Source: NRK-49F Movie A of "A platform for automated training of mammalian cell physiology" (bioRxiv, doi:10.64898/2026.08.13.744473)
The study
The authors build a device that sends timed pulses of drugs or other chemicals through microfluidic chambers of cultured mammalian cells while a moving fluorescence microscope images them, with or without feedback control.

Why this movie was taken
It belongs to the feedback experiment. NRK-49F cells (rat kidney fibroblast line) stably express ArcLight, a genetically encoded fluorescent pH/voltage reporter, shown in greyscale. Normal medium (pH 7-8) flows by default. The controller is off for the first 5 min; afterwards, whenever the mean cell fluorescence is above a preset level, the chamber gets a 30 s pulse of acidic medium (pH 1-2). One chamber is shown, 10X objective, probably chamber A of a pair controlled simultaneously. The stated imaging interval is 20 s, and the plots cover 30 min; the exact duration of this 118-frame file is not stated. The movie is downsampled to 10% of original size (about 5.6 µm per pixel, calculated from the stated calibration). No clock, scale bar or pulse marker is visible in the first and last frames.

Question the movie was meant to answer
How does the cells' fluorescence change over time under feedback-controlled acid pulses, and do individual cells behave alike?

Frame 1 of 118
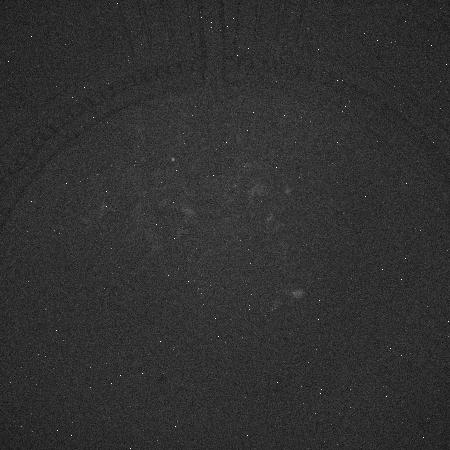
The system is a loose cluster of NRK-49F kidney fibroblasts attached inside a flow chamber, reporting their own acid-base state through ArcLight. From other work, ArcLight joins a membrane voltage-sensing domain to super ecliptic pHluorin, a pH-sensitive GFP variant (PMC4242678), on the cytosolic side. Protonation dims the fluorophore, and so does depolarization, so brightness mixes cytosolic pH with voltage. In normal medium, fibroblasts generally keep their cytosol near neutral with Na+/H+ exchangers, bicarbonate transporters and buffering proteins. A pulse at pH 1-2 should drive protons inward faster than these can remove them; washout then lets the cells recover, if their membranes and transporters survive. The controller repeats that challenge whenever mean fluorescence exceeds its set level, testing both recovery and whether cells share it.

At this moment the cells are presumably at baseline in normal medium with the controller off, though no marker confirms it. About twenty faint patches of ArcLight rise above the noise. They lie between the chamber centre and the channel that opens through the curved wall, and one brighter cell sits apart, farther from that opening. Most sharp single-point specks are probably camera noise, but two slightly larger compact spots could be rounded cells. The cells already differ in brightness, most likely through reporter expression, although focus, cell thickness or resting pH could contribute. One frame cannot separate these.

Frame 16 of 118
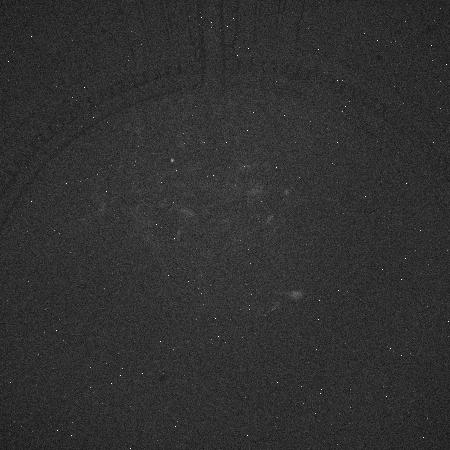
The cells hold a steady baseline: the same ArcLight-positive fibroblasts stay attached in the same arrangement, and none clearly brightens or dims beyond frame-to-frame noise. At the stated 20 s interval, this stretch spans about 5 min, matching the controller-off period, so normal medium was probably flowing throughout. Steady ArcLight is what cells in pH balance should give, with Na+/H+ exchange and bicarbonate transport offsetting metabolic acid while resting voltage stays roughly constant. The cell-averaged signal varies by only about 3%, but each faint cell is so close to background that small pH or voltage drifts of its own would be missed.

Flow has not visibly detached cells, and bleaching is not obvious, so a later abrupt, shared dimming would be easier to attribute to acid. The brightness ranking also persists, with the isolated cell still among the brightest. That favours stable differences such as reporter expression or cell thickness over passing fluctuations in pH, though it does not show whether the cells will respond alike.

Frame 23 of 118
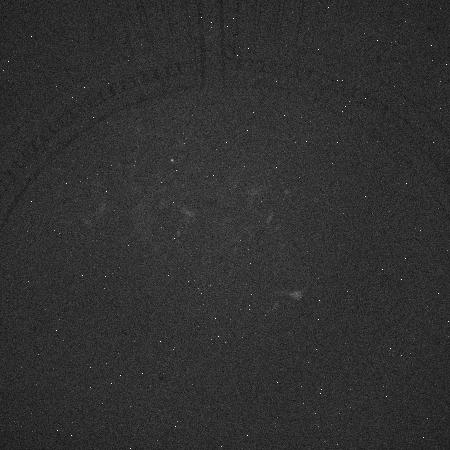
The fibroblasts begin to lose ArcLight signal in the latest frame, most likely because the first acid has just reached them. By the stated 20 s interval this is a little over 7 min in, past the point where the controller could begin pulsing. Through the preceding frames the signal stays within flicker, so cytosolic pH and voltage were probably near baseline; acid had either not been triggered or was still travelling through the tubing.

The cells' mean signal then falls by about a fifth in one frame, well beyond the 3% flicker of the baseline. The loss is graded: cells nearest the channel opening drop to roughly half, the flank of the cluster on the isolated cell's side to about 70%, while the opposite flank and the isolated cell are almost unchanged. That order suggests protonation of ArcLight following an acid front that enters at the channel, rather than a focus shift, although a single frame cannot show whether the dimming lasts. The cells remain attached in the same places.

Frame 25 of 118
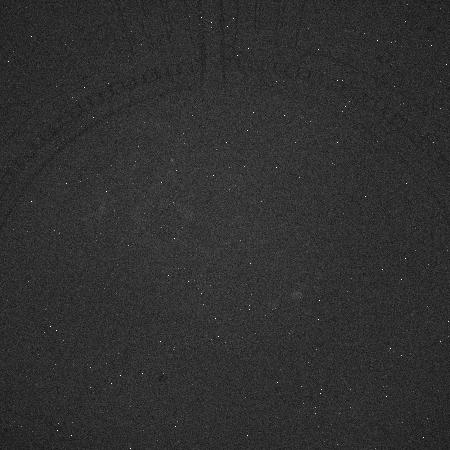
The fibroblasts are losing ArcLight signal together, most likely because acid has reached them and protons are entering faster than buffers and Na+/H+ exchange can clear them. The loss spreads away from the channel opening over about 40 s. Cells near the opening and on the isolated cell's side of the cluster sink into background first, the main central cell falls to about half, and the isolated cell, farthest from the opening, holds for a frame and then drops to about half. This confirms that the dimming noted earlier was the start of a real response.

From other work, ArcLight's fluorophore has a pKa near 7.1, so a drop to clearly acidic cytosol would quench most of it, whereas a 100 mV depolarization removes only 30-40% (PMC4242678). Bleaching should not be this abrupt after a steady baseline. Detachment or membrane rupture remains possible; recovery in place would argue against both.

The order fits an acid front entering at the channel. It does not explain depth: cells on the flank opposite the isolated cell still keep about 70% of their signal, so acid exposure or proton entry also differs across the cluster.

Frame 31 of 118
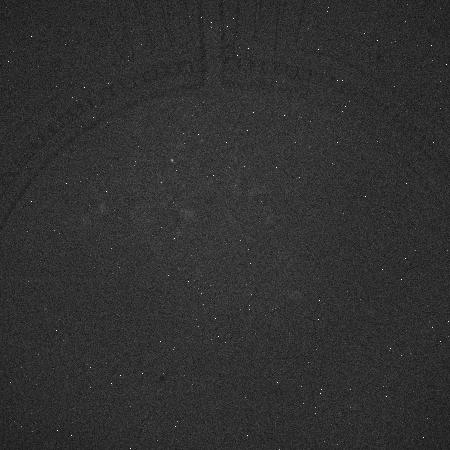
The fibroblasts are regaining ArcLight signal in place, so the acid has probably been washed out and they are restoring cytosolic pH. The cells' mean bottoms out at about a fifth of baseline 20 s after the last note and has returned to nearly 60% about 100 s later. A compact spot, possibly a rounded cell, reappears first and is back at its baseline brightness within about 60 s of the low point. The main central cell is close behind, the flank on the isolated cell's side lags, and the isolated cell stays near background for about 80-100 s before reaching a third of its former signal. Slow recovery after fast loss suits Na+/H+ exchange and bicarbonate uptake gradually removing the acid load, though slow washout could look similar.

Return at the same positions argues against wholesale detachment or rupture, and the staggered order makes a focus shift unlikely. Low expression cannot explain the early loss and late return on the isolated cell's side, because that flank holds some of the brightest cells at baseline; a longer or stronger acid exposure there is more likely. The isolated cell, last to dim, probably met both acid and fresh medium later, or recovers more slowly.

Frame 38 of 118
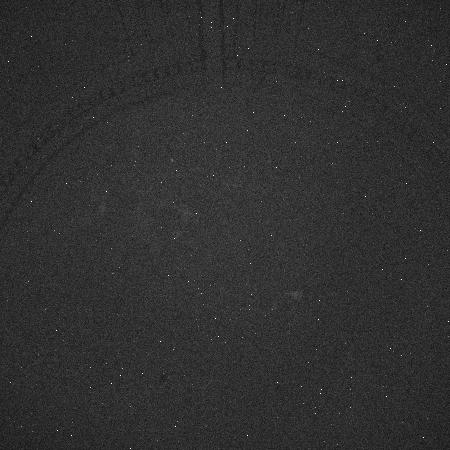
The fibroblasts recover only partly from the first acid load and then begin to lose ArcLight signal again, most likely because their mean fluorescence triggered a second pulse. The mean levels off at about 73% of baseline by frame 36, so the set level presumably lies below baseline. The main central cell and the flank opposite the isolated cell are almost restored, and the flank on the isolated cell's side reaches a little over half. The isolated cell climbs gradually to about 60%, so its late return was at least partly a delay.

Some cells do not return. A compact, probably rounded cell at the edge of the isolated cell's side stays near a quarter of its baseline, and two faint cells nearer the channel opening remain at background. They were among the first or most fully quenched, so lasting acid injury, with loss of reporter or unresolved acidification, is a reasonable guess.

In the last 20-40 s the flank on the isolated cell's side sinks again and the main central cell and compact spot fade, while the isolated cell still glows. Fast loss in the same places about 4-5 min after the first fits renewed proton entry better than bleaching. The isolated cell lags again, so its delay is probably reproducible.

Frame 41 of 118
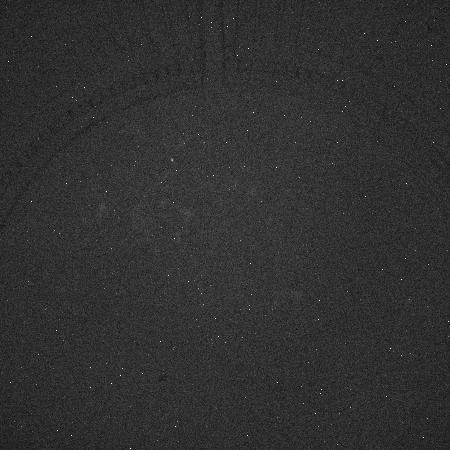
The cells are now in opposite phases of the second acid response: those nearer the channel opening are already regaining ArcLight while the isolated cell is still losing it. The compact spot brightens over the first 20-60 s. The main central cell dips to about half its baseline at frame 39 and is rising by the last frame, as are cells on the isolated cell's side of the cluster. Over the same minute, the isolated cell falls from about half its baseline to a quarter.

Opposite changes at the same time argue against bleaching, lamp drift or a uniform focus shift. They support a second acid pulse that is probably clearing from the channel side, letting buffers and Na+/H+ exchange catch up there, while it still loads the isolated cell, the one farthest from the opening. As that cell lagged in both loss and return the first time, late arrival of both acid and fresh medium is the simpler explanation, though slower proton handling remains possible.

The dip is shallower than the first: the cells' mean falls to about 40% of baseline rather than 20%, which suggests a smaller or shorter acid load. A mean across the chamber would blend the two phases and hide the delay.

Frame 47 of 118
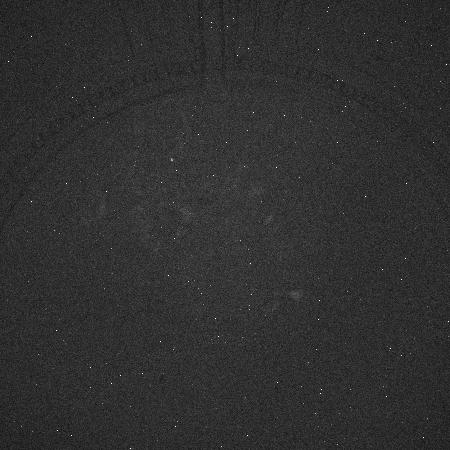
The fibroblasts recover most of their signal after the second acid load, which implies that proton removal by Na+/H+ exchange and bicarbonate uptake still works in most cells after two challenges. The isolated cell, down to a quarter of baseline at the start, regains ArcLight gradually over about 2 min and reaches about 70%, again among the brightest diffuse cells. The main central cell rises over about 80 s to near its baseline, and the compact spot holds. Cells on the isolated cell's side of the cluster re-emerge unevenly, and they pass their half-recovery before the isolated cell does.

The isolated cell therefore lags its neighbours again, which favours late acid and medium arrival at the cell farthest from the channel opening over impaired proton handling.

Recovery is not complete. The mean stands near 80% of baseline, and the cells that failed to return after the first load, including the rounded one at the edge, are still missing or dim. That argues against a uniform bleaching loss and for lasting injury or reporter loss in a few cells. With most others bright together, the mean has probably risen towards the level that would trigger another pulse.

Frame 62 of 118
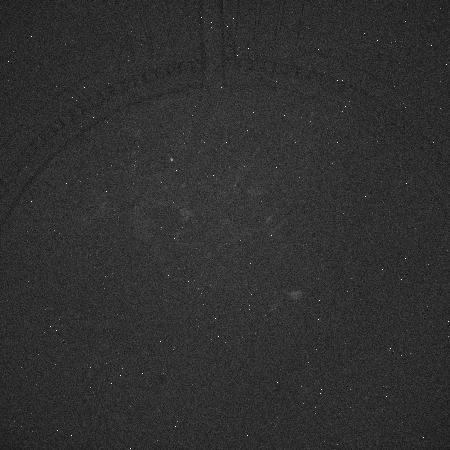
The fibroblasts go through a third acid load and recover, so they and the controller are cycling repeatedly. ArcLight stays bright for about 80 s, then fades in the main central cell and most strongly on the isolated cell's side of the cluster, while the compact spot loses over a third of its signal and the isolated cell still glows. The cells' mean reaches about 40% of baseline, much as in the second response. Within about a minute of that low point, the compact spot and cells nearer the channel opening are well on the way back, but the isolated cell is still at about 40%. It then rebuilds to about three-quarters over roughly 80-100 s, as proton removal catches up.

This dip starts about 5 min after the second, slightly later than the earlier 4-5 min spacing, as expected if recovery of the mean, rather than a timer, triggers each pulse. The lag has now occurred three times, favouring a fixed flow delay, though cell-specific proton handling is not excluded. The mean returns to within about 10% of its pre-pulse level, so this load adds little obvious new damage, but the cells lost after the first pulse have not come back.

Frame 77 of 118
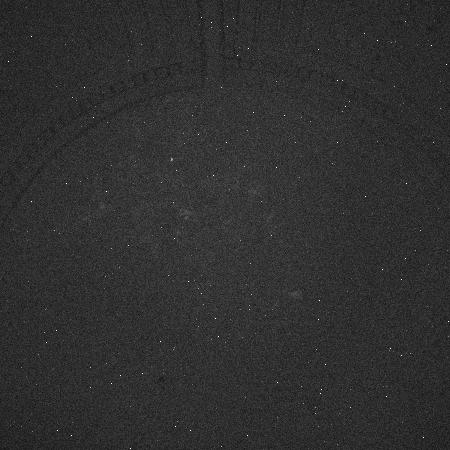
The fibroblasts hold a long recovered plateau and then take a fourth acid load, which the cells nearest the channel opening are already clearing. For at least 2 min ArcLight stays bright on both flanks and in the isolated cell. Within the next minute the flank on the isolated cell's side sinks into noise, and the main central cell and then the isolated cell dim. Over the last 100 s or so, the compact spot, main central cell and the quenched flank regain signal, while the isolated cell remains at about 40% of baseline. The lag has therefore recurred a fourth time, again fitting delayed delivery to the cell farthest from the opening, with slower proton handling possible.

This dip starts about 6 min after the third, against about 5 and 4.5 min for the two intervals before it, so the spacing is lengthening step by step. That suits feedback rather than a fixed timer. The mean probably crossed its threshold later, through slower proton removal, slight reporter loss or noise in a faint signal; these frames cannot separate them. Recovery of most cells in place still argues against gross membrane damage across the population.

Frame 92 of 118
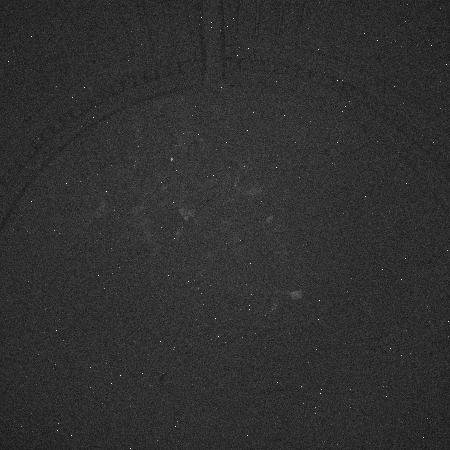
The fibroblasts complete their recovery from the fourth acid load and then hold a plateau of about 3 min with no new acid response. The isolated cell climbs steadily from about 40% to over 90% of its baseline, reaching most of that within 100-160 s and again after cells nearer the channel opening; a faint neighbour beside it reappears. The main central cell regains its signal within about 2 min, with a small bright spot now standing out against its margin, and the compact spot stays bright. This fits a quick initial return of cytosolic pH as acid clears, followed by slower proton removal as Na+/H+ exchange nears its set point.

A second small bright spot has become visible among faint cells on the flank opposite the isolated cell, where little stood out at baseline. It may be a cell rounding or blebbing, or reporter gathering in a compartment; these frames cannot tell.

The gap since the fourth dip now exceeds 7 min, longer than any earlier one, which supports feedback over a fixed timer. The mean sits at about 80% of baseline, so it is probably lingering just below threshold, held down by cells that never recovered, slight residual acidity, gradual bleaching or a falling background. A delivery failure is also possible.

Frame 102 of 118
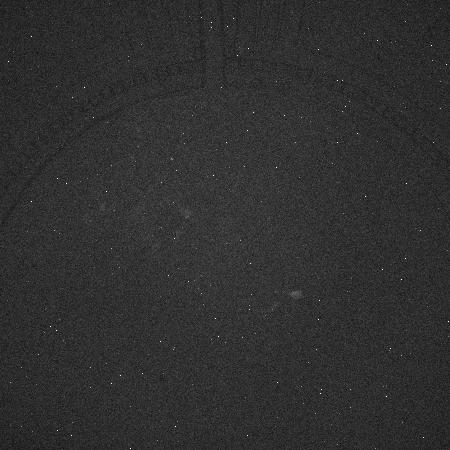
The fibroblasts hold their recovered plateau for nearly 3 min more, then begin what is most likely a fifth acid load. ArcLight stays within flicker until about frame 100. Within the next 40 s, cells near the channel opening and on the isolated cell's side of the cluster sink into background and the compact spot and main central cell fade, while the isolated cell loses only about a sixth of its signal. This familiar order fits protons again outrunning buffering and Na+/H+ exchange, with acid reaching the cell farthest from the opening last. The uneven loss argues against lamp drift or a uniform focus shift, though the dip is clear only in the latest frame.

The response starts roughly 10 min after the fourth, continuing the lengthening intervals. Renewed dimming weakens the lasting delivery failure I raised earlier and fits a mean that took longer to cross threshold. The cells' mean reaches its highest value since the first pulse about a minute before the dip, so a small upward fluctuation on a plateau just below the set level may have triggered the pulse. Incomplete recovery of some cells, gradual bleaching or a falling background could each have kept it there. The cells still respond quickly, so their ArcLight remains sensitive to acid after four challenges.

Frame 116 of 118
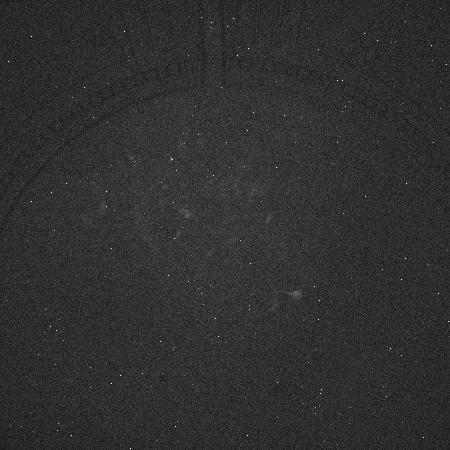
The fibroblasts complete a fifth acid response and recover, confirming the dip that was clear in only one frame in my last note. Over the first 40 s the compact spot regains ArcLight while the isolated cell fades to under half its baseline, the same opposite phasing as before. By about 100 s the flank on the isolated cell's side is re-emerging and the isolated cell is still at about half. It then rebuilds over roughly 2-3 min until its body and a thin process stand out. The process was already present at baseline, so it has risen back above noise rather than newly grown.

Acid is probably clearing from the channel opening first, letting Na+/H+ exchange and bicarbonate uptake restore cytosolic pH there sooner. Most cells return in place after five loads, so attachment and gross membrane integrity survive in most of the population. It is not unmarked, however. The cells lost after the first load are still missing or dim, and a faint cell beyond the main central cell has shrunk from a broad patch to a compact bright spot with under half its former area. That spot still dims with acid, so its reporter remains responsive; it has probably rounded up, a change expected of stressed fibroblasts. The cells share a reversible response, but its timing and depth differ, with delivery and proton handling still not separable.

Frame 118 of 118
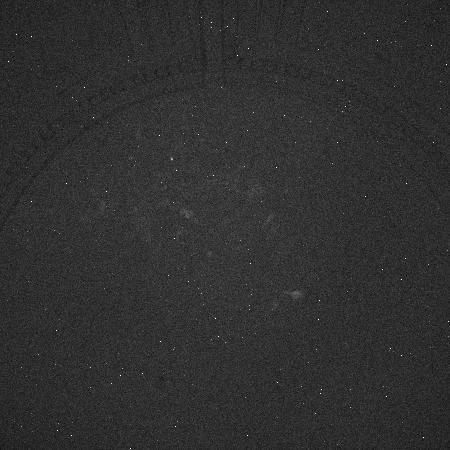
The fibroblasts end the movie on the recovered plateau after the fifth acid load, with cytosolic pH in most cells probably near its set point and no sixth response begun. The compact spot, main central cell, cells on both flanks and the isolated cell all keep their ArcLight signal in place. Slight softening of several cells in the last frame is within flicker. The isolated cell's thin process, clear at frame 116, is now fainter, which supports noise rather than growth or retraction.

Overall, most cells share a reversible acid response but not its timing or depth. The mean ends at nearly 80% of baseline: the isolated and main central cells are almost fully restored, while the rounded cell at the edge of the isolated cell's side never regained more than about a third and two faint cells nearer the channel opening never returned. Most of the lasting loss dates from the first, deepest load. The isolated cell's repeated lag best fits late delivery, since it lies farthest from the opening, although proton handling was not measured separately. At 20 s per frame the file would last about 39 min, longer than the 30 min plotted; if it instead spans 30 min, each frame is about 15 s and the first response falls at about 5.6 min, soon after the controller came on. Elapsed times are therefore provisional, while the order and relative lengthening of intervals stand.

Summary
NRK-49F fibroblasts probably balance acid entry against buffering and export through Na+/H+ exchange and bicarbonate transport, and ArcLight reports the result because protonation dims it. At the stated 20 s per frame, the cells held a steady baseline for about 7 min. They then dimmed and recovered five times, starting near 7.3, 12, 17, 23 and 33.5 min. These times are provisional: if the file spans the plotted 30 min, frames are about 15 s apart and the first response falls at about 5.6 min, soon after the controller came on. Each fall took tens of seconds. The mean dropped to about 20% of baseline in the first response and 40-45% in the others. Recovery took about 1-3 min, as expected if proton removal gradually catches up after acid washes out, although slow washout could look the same. Depolarization may add to the dimming, but near-complete loss in many cells exceeds the 30-40% reported for 100 mV (PMC4242678) and favours protonation. No marker shows the pulses, so acid is inferred as the cause. Most cells regained signal in place, but the mean came back only to 73-82% of baseline, and a few cells never returned after the first load. Intervals lengthened from about 4.5 to 5, 6 and 10 min, which fits feedback rather than a fixed timer.

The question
Largely answered for what the cells do, not for why. Fluorescence cycles: baseline (frames 1-22), deep loss (25-28), partial recovery (32-36), further dips near frames 39, 54, 72 and 103, each followed by a plateau. The cells share the response but do not behave identically. Timing follows distance from the channel opening: cells nearest it dim first and the isolated cell, farthest away, dims and recovers last, so the two are in opposite phases at frames 38-41. Depth differs by side: cells on the isolated cell's side lose nearly all signal in the first response, those on the opposite flank keep more than half. Outcome differs too, from nearly full recovery to none. Low signal and missing pulse markers prevent confirmation of the threshold or separation of delivery from proton handling.

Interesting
1. The response spreads away from the channel opening over about 40 s, and the isolated cell lags in all five responses. Two sister chambers (Movies B and C) show the same order and a similar side-to-side difference in depth, so delivery is the likely cause. Confidence in the lag is high, in its cause fairly high. A fluorescent tracer in the acid would show local arrival; reversing flow should reverse the order.

2. Pulses become less frequent while the plateau stays at about 80% of baseline, and the three sister chambers show only two responses before settling on plateaus below baseline. The mean may no longer reach a fixed set level, because some cells are lost, reporter bleaches or background falls. Confidence is high in the lengthening, low in the cause. Calibrated ratiometric pH imaging, a no-acid bleaching control and a Na+/H+ exchange inhibitor would help.

3. Not every cell is unharmed. A rounded cell at the edge of the isolated cell's side falls to about a third of its baseline after the first load and stays there, two faint cells nearer the opening vanish, and later another cell condenses to under half its area while small bright spots appear elsewhere. Focus on the chamber wall is unchanged. Confidence in the changes is fairly high, in acid injury moderate. Phase contrast and a membrane-impermeant death dye would test it.

